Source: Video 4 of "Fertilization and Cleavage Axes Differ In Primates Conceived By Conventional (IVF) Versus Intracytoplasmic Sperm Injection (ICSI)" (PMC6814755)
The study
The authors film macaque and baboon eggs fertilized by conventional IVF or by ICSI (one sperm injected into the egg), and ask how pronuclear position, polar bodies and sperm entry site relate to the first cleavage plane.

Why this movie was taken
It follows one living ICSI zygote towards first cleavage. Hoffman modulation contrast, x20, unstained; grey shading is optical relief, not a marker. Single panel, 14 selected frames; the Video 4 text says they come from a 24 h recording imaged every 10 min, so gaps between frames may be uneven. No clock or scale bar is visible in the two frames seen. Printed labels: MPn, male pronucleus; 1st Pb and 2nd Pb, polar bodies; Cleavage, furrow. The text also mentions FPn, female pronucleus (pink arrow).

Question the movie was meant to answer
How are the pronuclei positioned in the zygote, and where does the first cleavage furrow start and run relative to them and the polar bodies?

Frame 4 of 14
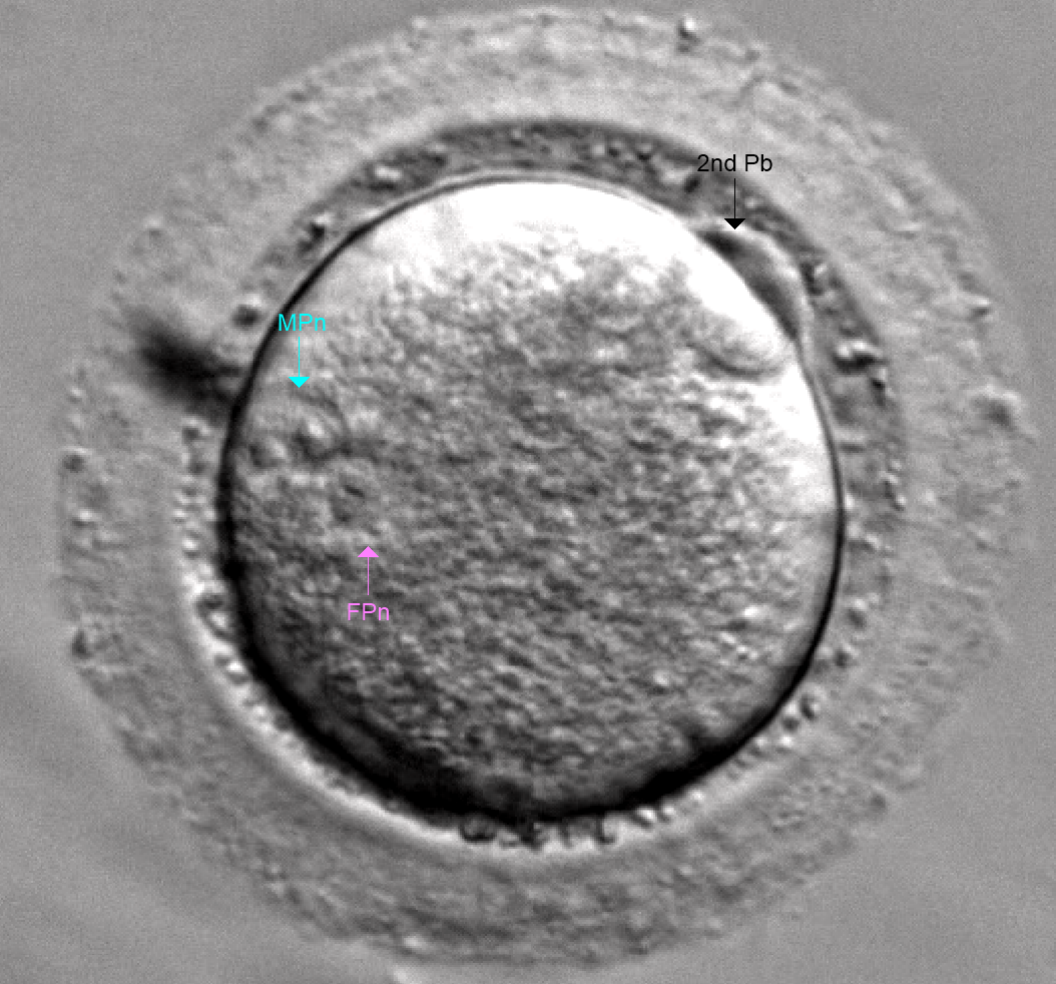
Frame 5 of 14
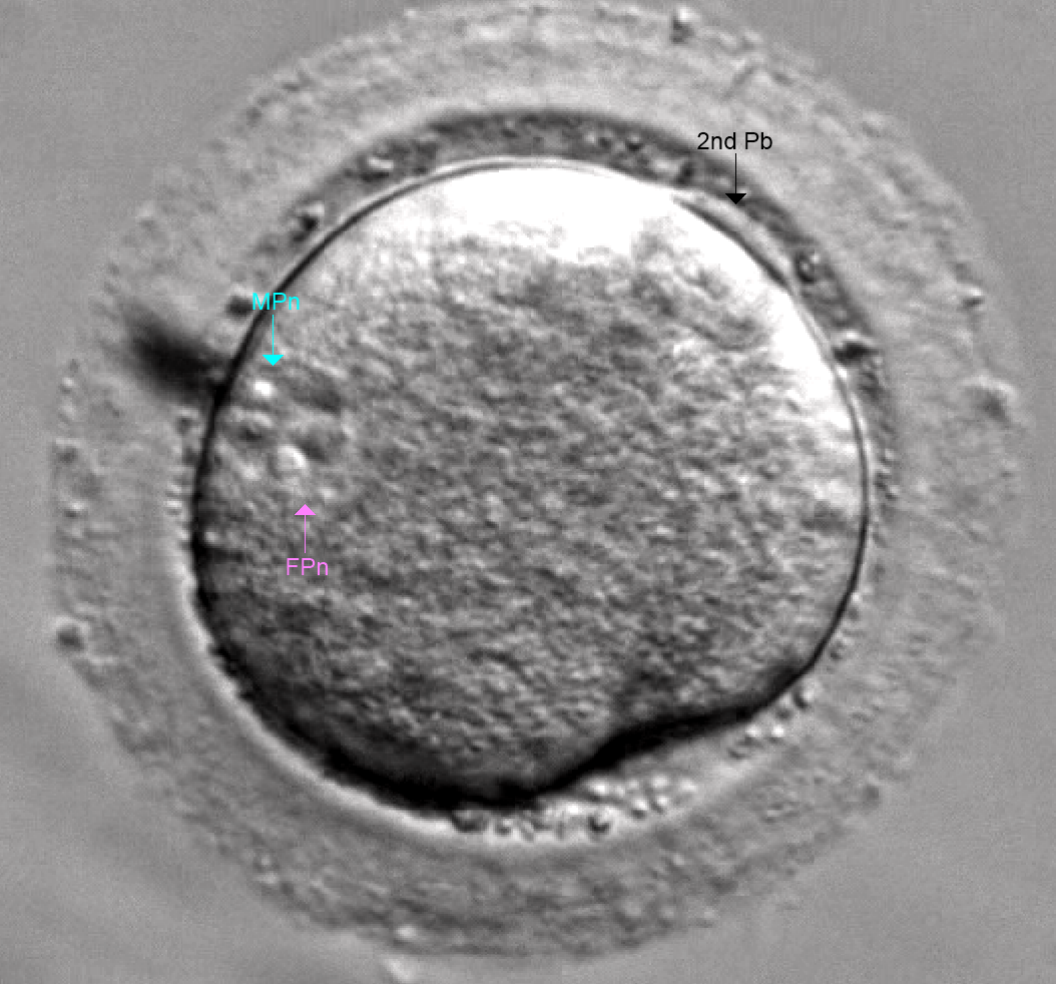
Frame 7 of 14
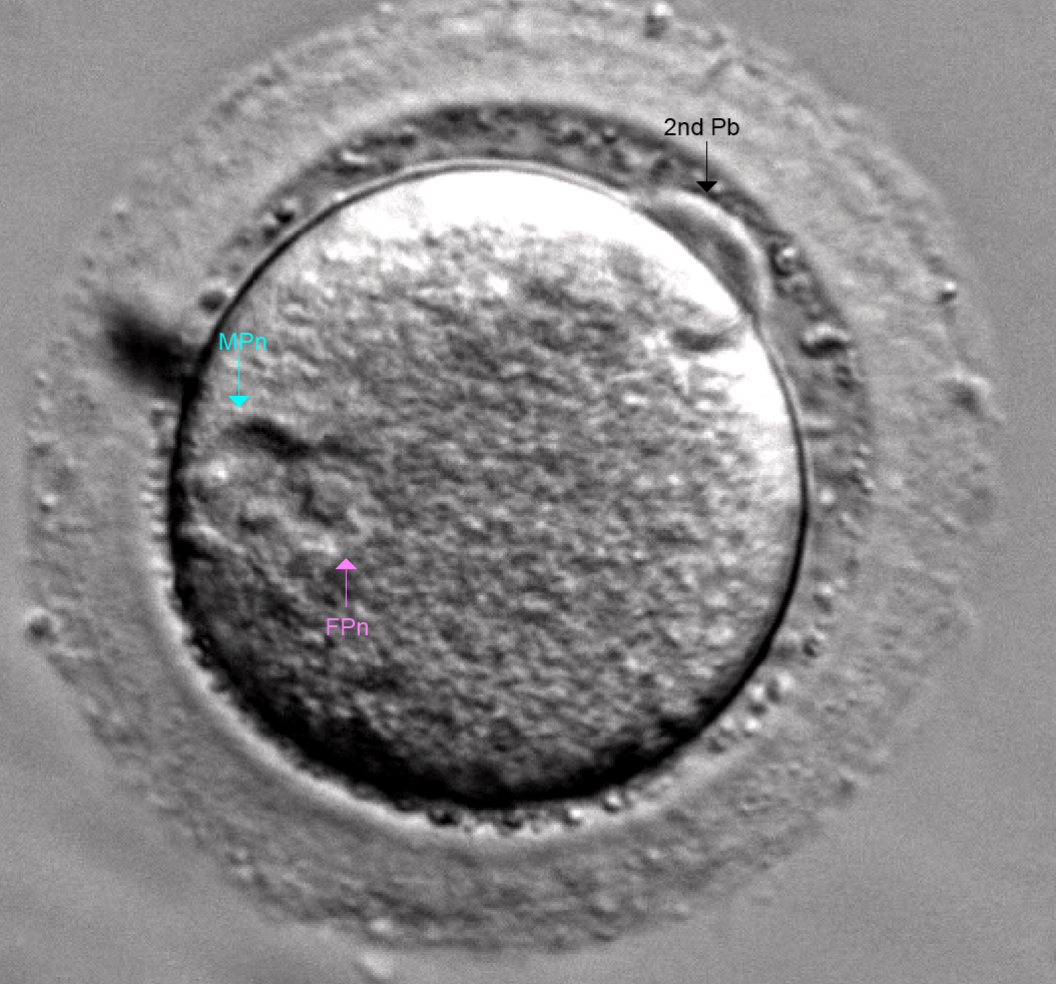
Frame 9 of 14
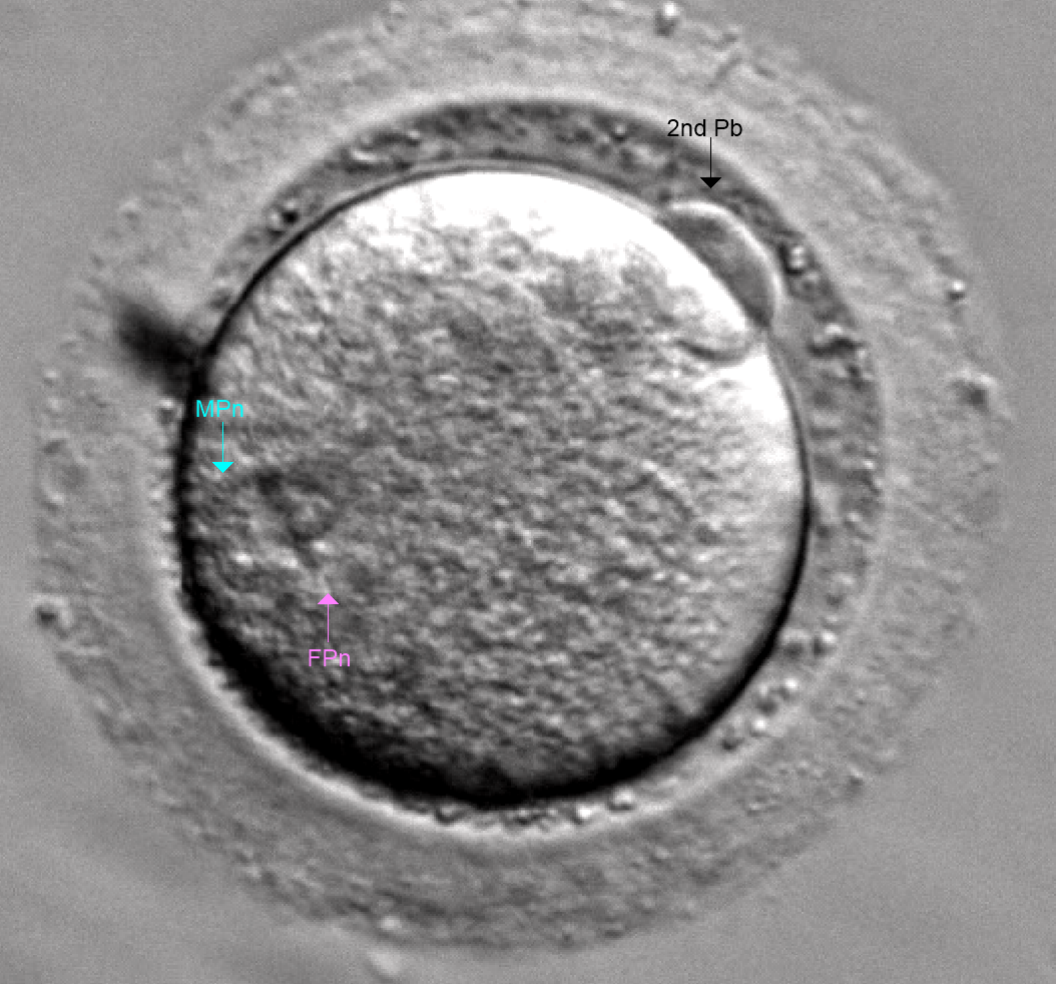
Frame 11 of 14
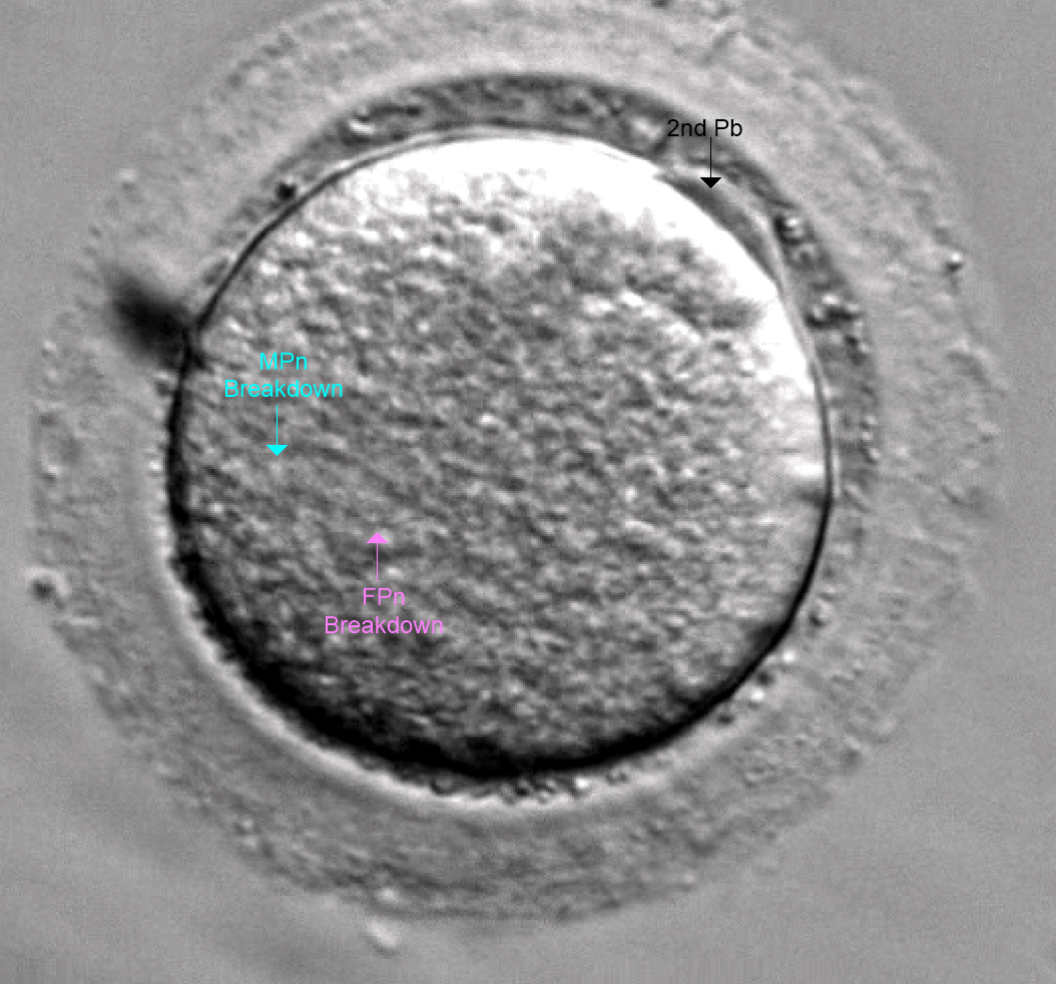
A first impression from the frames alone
The furrow runs almost perpendicular to the marked male-female axis and passes close to the pair's last position. Seen: the male-to-female arrow-tip line at breakdown (frame 11) is roughly at right angles to the projected furrow in frame 13. The midpoint between the marks lies about a tenth of a cell diameter from that furrow line. The pair had turned obliquely between frames 4 and 9. Inference: the interface between the parental genomes, reoriented late by the turn, could predict the plane better than the polar bodies do. Caveats: the arrow tips touch opposite edges of the pair, which biases the axis, and the plane is tilted in a single focal view.

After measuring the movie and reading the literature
First furrow probably crosses obliquely to pronuclear pair
In one monkey egg the first division seems to cut obliquely across the line joining the sperm and egg nuclei, and the apparent right angle depends on where the label arrows were placed.

The decisive test, pronuclear centres in 3D, cannot be run: the files hold one focal plane and 14 selected frames. Everything below is a projected angle with hand-placed ends, not blinded.

When a fertilized primate egg first divides, something must set the plane of the cut. The first reader saw that in this rhesus zygote the furrow runs at right angles to the line between the male and female pronuclei, and proposed that the interface between the parental genomes sets it.

The number is reproducible: arrow tips in frame 11 and furrow chord in frame 13 meet at 88 degrees. It is a poor measure of the pronuclei. They have vanished in frame 11, and both tips sit where they were in frame 10. The male arrow comes from above and the female from below, so the tips mark opposite edges of the pair and steepen the axis. Outlines judged by eye in frame 7 give 65 degrees, range 38 to 87. Figure 3A is the same egg; there both arrowheads come from the same side, and the axis lies 51 to 54 degrees from the furrow. Not everything points that way: edge-corrected tips in frame 7 still give 76 to 88 degrees. The division disc is tilted about 30 degrees, so one view cannot fix the true angle. An oblique cut is the likeliest picture, not a proven one.

Closeness of the pair to the furrow is weak evidence. The midpoint lies 0.07 to 0.16 cell diameters from the chord, and a random line through the centre comes within 0.1 about a quarter of the time. The paper already says furrows usually start near the last male pronucleus.

Other eggs do not follow an interface rule. Video 5 is steep (74 degrees), but Videos 6 and 7 and the Figure 3B egg are near parallel (13, 10 and 11 degrees). With the main movie, 3 of 5 are near parallel and 2 of 5 are not.

The paper's view is the reverse of the reader's: a line along the long axis of the paired pronuclei predicts the cut, and its stained eggs put the centrosomes between the pronuclei, at the future spindle poles. It does not tabulate this angle. This one egg looks like an exception to that rule, and most measured eggs fit it. Exceptions are known in human embryos: 49 of 138 frozen-transfer blastocysts came from zygotes scored as misaligned, with fewer live births.

What is seen is a furrow off the last pronuclear axis in projection. Cause is untested. The right angle is largely a labelling effect, and the proposed predictor is not supported. The original z-stacks, with pronuclear centres marked in the last frame before breakdown, would settle whether this egg breaks the long-axis rule.

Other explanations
(a) The plane truly lies at the pronuclear interface, perpendicular to the axis (about 15%). For: tips give 88 deg; corrected frame 7 tips 76-88; Video 5 gives 74. Against: the Fig 3A2 marks; 3 of 5 zygotes near parallel; duplicated centrosomes lie between the pronuclei and mark the spindle poles, which favours a plane containing the axis (Fig 5).

(b) The plane contains the pronuclear axis in 3D and only looks oblique (about 10%). For: the authors' long-axis rule; 3 of 5 zygotes near parallel; disc tilt of 30 deg. Against: it needs a large depth offset of the pair; at 49 deg projected and 45 deg of pair tilt the residual is still about 7 deg.

(c) The spindle or cell contents turn after envelope breakdown (about 2 h by Fig 3 times), so the last pair axis does not set the plane. This is about cause, so it can hold together with the best explanation; no separate probability. Not testable here.

(d) Polar bodies predict the plane better in this zygote: the furrow ends at the 1st polar body cleft. The paper reports membrane flow sweeping polar bodies into furrows, so final position is not evidence of prediction. Also about cause, and not tested here.

About 10% is left for a misread pair or another geometry.

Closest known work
Nearest opened: PMC13221487 (Liu 2026, human IVF/ICSI, opened at keyword passages). Same: scores the cleavage plane against the last pronuclear axis before fading; 89 aligned and 49 misaligned of 138 frozen-transfer blastocysts, with more live births when aligned. Differs: human, two categories rather than an angle. What is left as new is only a single macaque example, measured in projection.

PMC6814755 (source, opened). Same: pronuclear orientation offered as predictor of the plane. Differs: plane along the long axis, no angle to it tabulated.

Nakaoka 2021 (first cleavage perpendicular to the pronuclear axis), Mizobe 2024 and Porokh 2022 (plane dictated by pronuclear topology, not polar body position): seen only as citations in PMC13221487.

PMC11286845 (Porokh 2024, human zygotic spindle orientation): tried, not in the open collection.

PMC11199590 (human first spindles, opened at keyword passages): poles can be offset; nothing on the pronuclear axis in the passages returned.

PMC8563290 (bovine dual spindles), PMC11741683 (mouse first cleavage): abstract openings only. Hiiragi and Solter (mouse): known here only as cited by the source paper.

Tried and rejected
Frame 11 tips as centres: rejected, pronuclei gone and both tips match frame 10. Outlines in frames 8-10: borders too ambiguous for one centre. Closeness of the pair to the furrow as evidence: rejected, chance gives 22-27% and the paper already places furrow start near the former MPn. Video 3: no cleavage in frames viewed. Video 7 frames 6-14 are after first cleavage, so only frames 3 and 5 were used for the angle. The general claim that the long-axis rule fails in macaque ICSI eggs, made in my first draft: withdrawn, 3 of 5 zygotes fit the rule.

